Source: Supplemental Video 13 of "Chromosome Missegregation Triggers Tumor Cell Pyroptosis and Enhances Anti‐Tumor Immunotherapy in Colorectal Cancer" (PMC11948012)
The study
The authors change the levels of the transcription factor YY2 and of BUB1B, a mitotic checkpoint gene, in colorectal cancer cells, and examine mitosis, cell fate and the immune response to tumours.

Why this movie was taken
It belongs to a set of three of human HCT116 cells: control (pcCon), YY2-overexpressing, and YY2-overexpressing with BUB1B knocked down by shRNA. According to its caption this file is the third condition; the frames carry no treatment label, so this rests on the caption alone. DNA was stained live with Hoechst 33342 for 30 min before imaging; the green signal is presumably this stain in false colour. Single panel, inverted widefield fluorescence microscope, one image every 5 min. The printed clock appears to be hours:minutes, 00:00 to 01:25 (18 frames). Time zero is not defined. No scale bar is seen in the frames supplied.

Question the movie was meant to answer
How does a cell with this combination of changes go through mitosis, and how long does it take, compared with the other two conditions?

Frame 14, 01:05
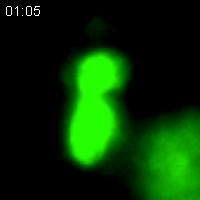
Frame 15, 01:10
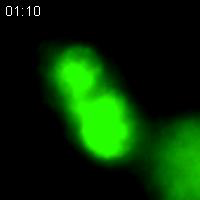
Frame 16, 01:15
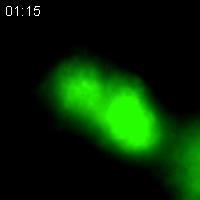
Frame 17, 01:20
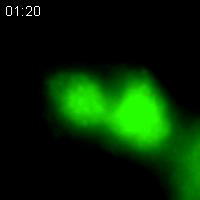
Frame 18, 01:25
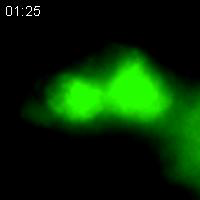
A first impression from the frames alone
Joined, unequal chromosome groups turn together but do not move apart for 20 minutes. Seen: from 01:05 to 01:25 the two groups keep nearly the same projected spacing while the axis through them turns about 100 degrees in one sense. By 01:25 each group tapers toward the junction, giving a bow-tie outline. Known: human sister sets normally move several micrometres apart within minutes of anaphase onset, and the notes record this in a BUB1B-knockdown cell of the same study. Inference: the groups behave like one mechanically linked body. Possible causes are a chromatin bridge or tangled sister DNA, anaphase stalled by failed spindle elongation, partial cohesin cleavage or cohesion fatigue without true anaphase, or a folded plate that never divided. Both groups tapering toward the junction mildly favours stretched chromatin, but saturation and blur can merge two close sets. Tilt would have to offset real separation in every frame to explain the constant spacing.

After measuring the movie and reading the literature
Close, turning chromosome groups also stall in controls
In this one dividing cancer cell the two chromosome groups stay close together and swing round by about 100 degrees for 20 minutes, but control cells in the same study end up just as close and the whole cell turns too, so the film gives no evidence that the DNA was left tied together.

The test that a mechanical link would need, signal in the neck beyond blur, could not be made: my version missed bridges that I added artificially. There is also no z-stack, no spindle marker and only one cell per condition. What follows concerns six cells in six movies.

The first reader's description holds. Over 20 minutes the two groups keep a spacing of 46-58 px depending on method, with no outward trend, while their axis turns about 104 degrees in one sense. One group is larger and brighter. Much of the DNA is clipped in every frame, and the smaller group is soft in two frames, so neither the size ratio nor the neck brightness can be read as DNA content.

The inferred link does not follow. All 3 of 3 control cells opened finish at similar spacing. Scaled to each cell's own metaphase plate, controls lie at 0.49-0.66 and this cell at 0.49-0.63. Two of those controls were followed for 10-15 minutes: one held its spacing throughout with a bow-tie outline (Video 7), the other grew slightly and then held as a joined, unequal 'snowman' (Video 9). The measurement can see true separation: in the BUB1B-knockdown cell of Video 10 spacing rises from 49 to 93 px and the gap goes black. That movie, which set the expectation of wide separation, is the exception, 1 of 5.

The faint outline around the DNA turns with it, by 103 degrees. The simplest inference is that the cell or daughter pair turned and carried both groups. None of the 5 other movies shows a comparable turn, but one turning cell is not a phenotype.

Evidence on the other side: this cell was followed longer than any control after separation, and its neck stayed at 180 or above of 255 while two control necks fell to 120 and 103. Clipping could explain that, but a bridge is not excluded. Tilt and light damage may also contribute. A Hoechst derivative under illumination is known to tangle sister chromosomes and impair anaphase spindle elongation (PMC10509460), though with a different dye and lamp.

The paper prints stills of this cell, joined groups included, in Fig S9G. It uses the movies to time nuclear envelope breakdown to anaphase, and scores bridges in other, fixed cells.

Verdict: a true description of one cell, most likely ordinary late mitosis under clipped widefield imaging, with close spacing matched in controls. Unsaturated z-stacks of many cells per condition would be needed to revive the idea of a link.

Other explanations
1. Bulk chromatin bridge or tangled sister DNA in this cell (about 15%). For: the neck stays bright and rises again at 01:25; bridges exist in this study's fixed cells (Fig 5H). Against: 3 of 3 control cells have similar spacing; no discrete strand seen. The neck test cannot decide: it missed added synthetic bridges of 40 and 80 grey levels.
2. Dye-and-light damage hindering separation in all conditions (about 25% as a contributor, overlapping). For: Hoechst with repeated exposure; close groups in 3 of 3 controls; SiR-Hoechst plus light causes severe bridges and impairs spindle elongation (PMC10509460). Against: different dye and light; 1 of 5 opened movies (shBUB1B) separated fully under the stated protocol; no unlit or undyed control.
3. Tilt hiding separation (about 30% as a contributor, overlapping). For: smaller group defocused in frames 16-17; single plane. Against: it must offset separation in every frame. No z-stack, so untested.
4. Folded plate or cohesion fatigue without anaphase (about 7%). For: in pcYY2 Video 12 a plate looks like two groups at 00:35-00:55, then one ring or plate again, so this mimic does occur here, 1 of 5. Against: this DNA lengthens to 107-114 px in 4 of the last 5 frames, stays two-lobed for 20 min and dims.
5. Failed spindle elongation or a BUB1B-specific stall (under 5%). No spindle marker; controls look similar; shBUB1B alone separates.

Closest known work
PMC10509460 (opened in part), nearest: SiR-DNA plus light gives anaphase bridges, impaired sister segregation and impaired spindle elongation. Same: live DNA-dye imaging, groups that fail to move apart. Differs: SiR dye, other cell lines, bridges resolved by confocal. 
PMC11948012 (opened in part, source): same cell as stills; spacing and rotation not measured in the parts read.
PMC10620154 (opened in part): strong illumination prolongs mitosis. Differs: timing before segregation.
PMC8098747 (abstract only): loss of EG5 and KIF4A blocks spindle elongation; proteins not perturbed here.
PMC6959978 (abstract only): division axis re-oriented in telophase in mouse epidermis. Same: axis of a daughter pair turns after anaphase.
PMC4963475 (abstract only): BubR1 pools in alignment and checkpoint.
Left as new: nothing demonstrated; only one cell's unusually large turn.

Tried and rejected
Neck-excess test: bridge-free two-blob fits gave residuals near zero or negative here and in controls, but failed its positive control (added bridges of 40 and 80 grey levels not recovered), so it is discarded.
First plate lengths: boxes cut the plate in Videos 7 and 13. Remeasured without boxes: Video 7 is 72-73 px, not 63.4; this movie 93.0, not 90.9. Control ratios fell from 0.73-0.75 to 0.64-0.66; the conclusion is unchanged.
DNA-content ratio: rejected for clipping and defocus.
Micrometres: not given; no calibration in the movie and no clearly stated bar length for S9G.
Watershed spacing failed or jumped at some thresholds, so the blob fit was used between movies; its rms error is 10-28 grey levels and it overestimates the neck in several frames.

